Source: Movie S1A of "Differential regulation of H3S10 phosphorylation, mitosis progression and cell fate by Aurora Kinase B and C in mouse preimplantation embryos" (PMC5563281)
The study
The authors raise or lower Aurora kinase B or C in one blastomere of the 2-cell mouse embryo by injecting mRNA or siRNA, and ask whether this affects mitosis and later cell fate.

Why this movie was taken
It is the control of the live-imaging series covering the 2- to 4-cell division. One blastomere was injected with Securin-mCherry mRNA (red; brightness reports the amount of Securin protein) and H2B-GFP mRNA (green; labels chromosomes; overlap with red looks yellow). The other blastomere was not injected. Single panel, fluorescence over a grey transmitted-light image, 20× objective. Frames are 15 min apart; the printed clock runs from 18000 to 29700 s (about 3.25 h). What clock zero refers to is not stated. The printed scale runs 0–100 µm.

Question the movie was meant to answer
How do the Securin-mCherry signal and the labelled chromosomes behave over time in the injected blastomere?

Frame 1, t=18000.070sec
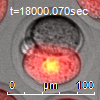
This mouse embryo is passing from two to four cells inside its zona pellucida, with a small body in the cleft that is probably a polar body. Only one blastomere makes the reporters. Its unlabelled sister already shows an inner curved boundary inside a slightly larger outline, so it has probably divided into two overlapping cells, although one focal plane cannot prove this. Securin is known to bind and inhibit separase, the protease that cuts the cohesin holding sister chromatids together. Once every kinetochore is properly attached, the spindle checkpoint is satisfied and APC/C-Cdc20 marks securin for destruction, which frees separase and starts anaphase. Aurora B and C help correct faulty attachments and sustain the checkpoint, so the timing of securin loss relative to chromosome separation is a readout of their activity. This presumed control sets the normal timing.

The injected blastomere is probably in late interphase, likely G2, or early prophase. Its H2B-GFP fills one roughly round region about 20 µm across and is almost absent from the cytoplasm, as expected while an intact nuclear envelope retains it. Securin-mCherry is abundant throughout the cytoplasm, consistent with low APC/C activity toward it; much of that signal is at the display ceiling, so a small early loss could be hidden. The injected blastomere shows no cleavage furrow.

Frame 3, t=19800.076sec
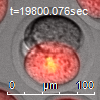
The injected blastomere has entered mitosis: its nuclear envelope probably broke down between 18000 and 18900 s, letting unbound H2B-GFP spill into the cytoplasm. Cytoplasmic H2B-GFP rose from almost nothing to a faint, lasting haze in that interval, just as the round nuclear region shrank into a compact, uneven mass. By 19800 s the chromosomes form an irregular band, roughly 10 µm wide and nearly 20 µm long, with ragged projections, consistent with prometaphase chromosomes still being gathered by the spindle. The dimmer H2B-GFP in the band may reflect spread or defocused chromosomes as well as the escaped reporter, so it need not mean DNA loss.

If this band is a forming plate seen edge-on, it already leans, which would put the spindle about 30° from the contact with the sister. The blastomere has also become slightly rounder and bulges further toward that sister, as expected if cortical tension rises at mitotic entry.

Securin-mCherry remains abundant throughout the cytoplasm and the chromatin is still one mass, so separase is probably still restrained while kinetochores attach. The uninjected side keeps its double outline, consistent with two overlapping cells, and shows no new furrow.

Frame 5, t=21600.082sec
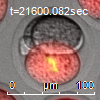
The injected blastomere is in late prometaphase or early metaphase, with microtubules and kinetochore motors probably drawing its chromosomes to the spindle equator. The irregular H2B-GFP band tightened into a slimmer, brighter bar by 20700 s, then became thinner and kinked by 21600 s, about 20 µm long and 5 µm wide along its thin part. The kink could be a wavy plate, chromosomes still being aligned or the plate turning in three dimensions. No two separating masses are visible, so anaphase has not been seen.

The plate keeps nearly the same oblique angle as before, so the chromosomes are tightening along an axis already set in prometaphase; the spindle probably stays tilted about 30° to the sister contact.

Securin-mCherry still fills the cytoplasm but has probably begun to fall, by somewhat under a tenth at 21600 s while neighbouring embryos held steady. That would place the start of APC/C-driven destruction around the end of alignment, although a loss this small is uncertain because the brightest cytoplasm is still at the display ceiling. Enough securin probably remains to restrain separase. The uninjected side shows no new furrow.

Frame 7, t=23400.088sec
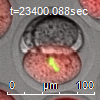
The injected blastomere is now clearly destroying securin while its chromosomes are still held at metaphase. Securin-mCherry fell to roughly five sixths of its starting level by 22500 s and under three quarters by 23400 s, which strengthens the hint in my last note. The bright neighbouring embryo beyond the uninjected side hardly changed, so bleaching or focus drift does not explain the loss, and APC/C-Cdc20 activity is the likelier cause. In ordinary mitosis securin destruction begins only after the spindle checkpoint is satisfied, whereas mouse oocytes begin removing excess securin earlier, in prometaphase (PMC8280194). Checkpoint satisfaction is therefore probable here, but the movie does not report it.

The chromosomes straightened from the kinked band into a compact, brighter H2B-GFP bar by 22500 s and kept its oblique orientation, so the kink probably reflected unfinished alignment. At 23400 s they still form one mass about 20 µm long, slightly thicker at the end near the sister. Remaining securin, along with CDK1 activity, may still be holding separase in check.

The injected blastomere has widened slightly and bulges less into its sister. On the uninjected side the nearer outline is rounding up and pulling away from the outline behind it, which fits two overlapping daughters shifting on each other better than one cell entering mitosis.

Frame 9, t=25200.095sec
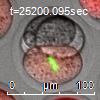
The injected blastomere is still in metaphase and is destroying securin without yet separating its chromatids. Securin-mCherry fell relative to a steady neighbouring embryo at both steps, to about half its starting level by 25200 s; the whole field was slightly brighter at 24300 s, which masks the first step. The loss is now steady, about an eighth of the starting amount per 15 min, which strengthens the case for APC/C-Cdc20 degradation over bleaching. Enough securin or CDK1–cyclin B activity probably remains to restrain separase. The extra securin made from injected mRNA might also slow its release.

The H2B-GFP bar became slightly broader and less even by 24300 s, then compacted again at a similar oblique angle by 25200 s. Because it reversed and no gap opened, this was probably plate movement or focus change rather than early anaphase. The paler securin signal also leaves H2B-GFP more dominant in the overlay, so that shift needn't mean a chromatin change.

The uninjected side now shows a rounder near cell lying over a wider outline that extends past it on both flanks. This is best read as two overlapping daughters, as I suspected from the first frame, rather than one cell rounding for mitosis. The injected blastomere has no clear furrow.

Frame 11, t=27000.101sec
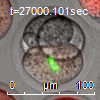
The injected blastomere has now destroyed about three quarters of its securin but still has not visibly separated its chromatids. Securin-mCherry fell again by 26100 s and is only a faint cytoplasmic tint by 27000 s, while the neighbouring embryo beyond the uninjected side stays bright, so sustained APC/C-Cdc20 activity remains the best explanation. That bright neighbour has only just gained cytoplasmic H2B-GFP, as this blastomere did at mitotic entry, so it probably still lies before its own securin loss. Another neighbour already has H2B-GFP in its cytoplasm and fades over the same hours, so its decline is probably mitotic destruction too rather than bleaching.

The chromosomes persist as one oblique H2B-GFP bar about 20 µm long, with slight unevenness but no lasting gap. Separase is probably near release, but residual securin or CDK1–cyclin B inhibition may still hold cohesin intact. Very early separation would not be resolved here.

On the uninjected side the near cell is compact and sharply outlined against granular cytoplasm of the cell behind it, further support for two overlapping daughters. The injected blastomere shows no furrow.

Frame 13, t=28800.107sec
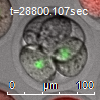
The injected blastomere has separated its chromosomes and cleaved into two daughters, so separase was evidently released once securin was nearly gone. At 27900 s Securin-mCherry was down to about a tenth of its starting level while H2B-GFP still formed one bar, slightly less even than before. By 28800 s two chromatin masses lie about 30 µm apart, one per daughter, so anaphase and furrowing both fell largely within 15 minutes, a sharp switch after nearly two hours of gradual securin loss.

The masses separated almost perpendicular to the old bar, and the cleft runs close to where it lay, confirming an edge-on metaphase plate and the tilted spindle. Spindle signals probably activated RhoA and an actomyosin ring there. The daughters may still share a midbody.

A faint, thin H2B-GFP trail runs between the two masses, two to three times brighter than the surrounding cytoplasm. It is probably trailing chromosome arms or a fine chromatin bridge passing through the cleft; one plane cannot say which, or whether all the DNA has been resolved.

Each mass is compact, consistent with telophase or early nuclear reformation; the dimmer one may be out of focus. The uninjected side has not abruptly reorganised at any step, so its division probably came before the movie began.

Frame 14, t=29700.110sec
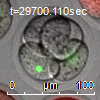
The injected blastomere's daughters are settling into a post-mitotic state, with their chromosomes further apart and securin still absent. The two H2B-GFP masses are now roughly 40 µm apart, up from about 30 µm, through late spindle elongation, daughter repositioning or both. The thin H2B-GFP trail between them is no longer visible, so the chromatin has probably been drawn in or resolved, unless it left focus. One mass is a smooth, bright disc about 8 µm across, consistent with tightly packed telophase chromatin, though sharper focus contributes. The other is dim and spread, so it probably lies out of the focal plane; this need not mean decondensation or lost DNA.

Securin-mCherry has not recovered. In other cells APC/C-Cdh1, active from late mitosis into G1, can also target securin (PMC2635356), which could explain this, although depleted mRNA is possible. The fading neighbour has also lost most of its securin. The bright neighbour, which released H2B-GFP into its cytoplasm about an hour ago, has now lost roughly a quarter of its own, so securin loss follows each cell's mitotic entry rather than the imaging clock.

The daughters now overlap as they relax and pack together. The near cell of the uninjected pair has spread toward them over the cell behind it. The embryo therefore has four cells, the uninjected side having probably divided before the injected one; without labelled chromatin its anaphase cannot be timed.

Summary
Securin restrains separase until APC/C-Cdc20 destroys it, linking spindle checkpoint satisfaction to chromatid separation. At 18000 s the injected blastomere was probably in late interphase or early prophase, with a rounded H2B-GFP nucleus and Securin-mCherry throughout its cytoplasm. Its nuclear envelope probably broke down by 18900 s, when H2B-GFP spilled into the cytoplasm. Its chromosomes gathered into a band by 19800 s and a thin bar by 20700 s, which kinked at 21600 s and straightened by 22500 s, as expected when alignment finishes. Securin was perhaps falling at 21600 s and clearly by 22500 s, then dropped steadily to about half by 25200 s, a quarter by 27000 s and a tenth by 27900 s. The plate nevertheless stayed single until 27900 s. By 28800 s two chromatin masses lay in two daughters, joined by a faint trail of H2B-GFP, so anaphase onset and most of cleavage fell within one 15-min interval. By 29700 s the masses were about 40 µm apart, the trail was gone and securin had not recovered. The embryo was then four-celled. Separase, APC/C, CDK1 and the spindle itself are inferred from other work, since none was labelled.

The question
The movie answers this clearly for the order of events, in one blastomere. Securin-mCherry stayed high while chromosomes gathered (18000–20700 s), though display saturation could hide a small early loss. It declined steadily while they sat at the plate (22500–27900 s), and was near background before they separated (27900 to 28800 s). Neighbouring embryos support degradation over bleaching: one held its signal until after it too released H2B-GFP into its cytoplasm, then began to lose securin, and another that had already done so faded throughout. The answer is only partial on exact timing: 15-min sampling hides anaphase, and single-plane focus affects H2B-GFP brightness. One example per condition cannot establish an Aurora effect.

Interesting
First, mitosis was slow for a control. Envelope breakdown to anaphase took about 150–180 min, against medians of 57–77 min in published two-cell embryos carrying cyclin reporters (PMC5575289), and most of it was spent as a single plate with falling securin. Surplus reporter may compete for APC/C or keep separase inhibited, or attachment correction or imaging stress may be responsible. I am confident of the delay, not the cause. Titrating securin mRNA against an H2B-only control, with a cyclin B1 reporter, would test it.

Second, the uninjected side probably divided before its partner. A curved boundary was already present at 18000 s, the near cell later drew back to reveal another behind it, and no abrupt cleavage was seen there. Confidence is moderate; the injection or reporters may have delayed the partner, or the sisters may simply be asynchronous. Membrane and H2B labels in both blastomeres, imaged in three dimensions, would decide it.

Third, the spindle was tilted about 30° to the sister contact from prometaphase onward, and a faint chromatin trail linked the separating masses at 28800 s. The tilt may help set four-cell geometry; the trail may be late-resolving chromosome arms. Confidence is moderate for both; z-stacks with spindle labelling at 1–2 min intervals and lineage tracing would test them.

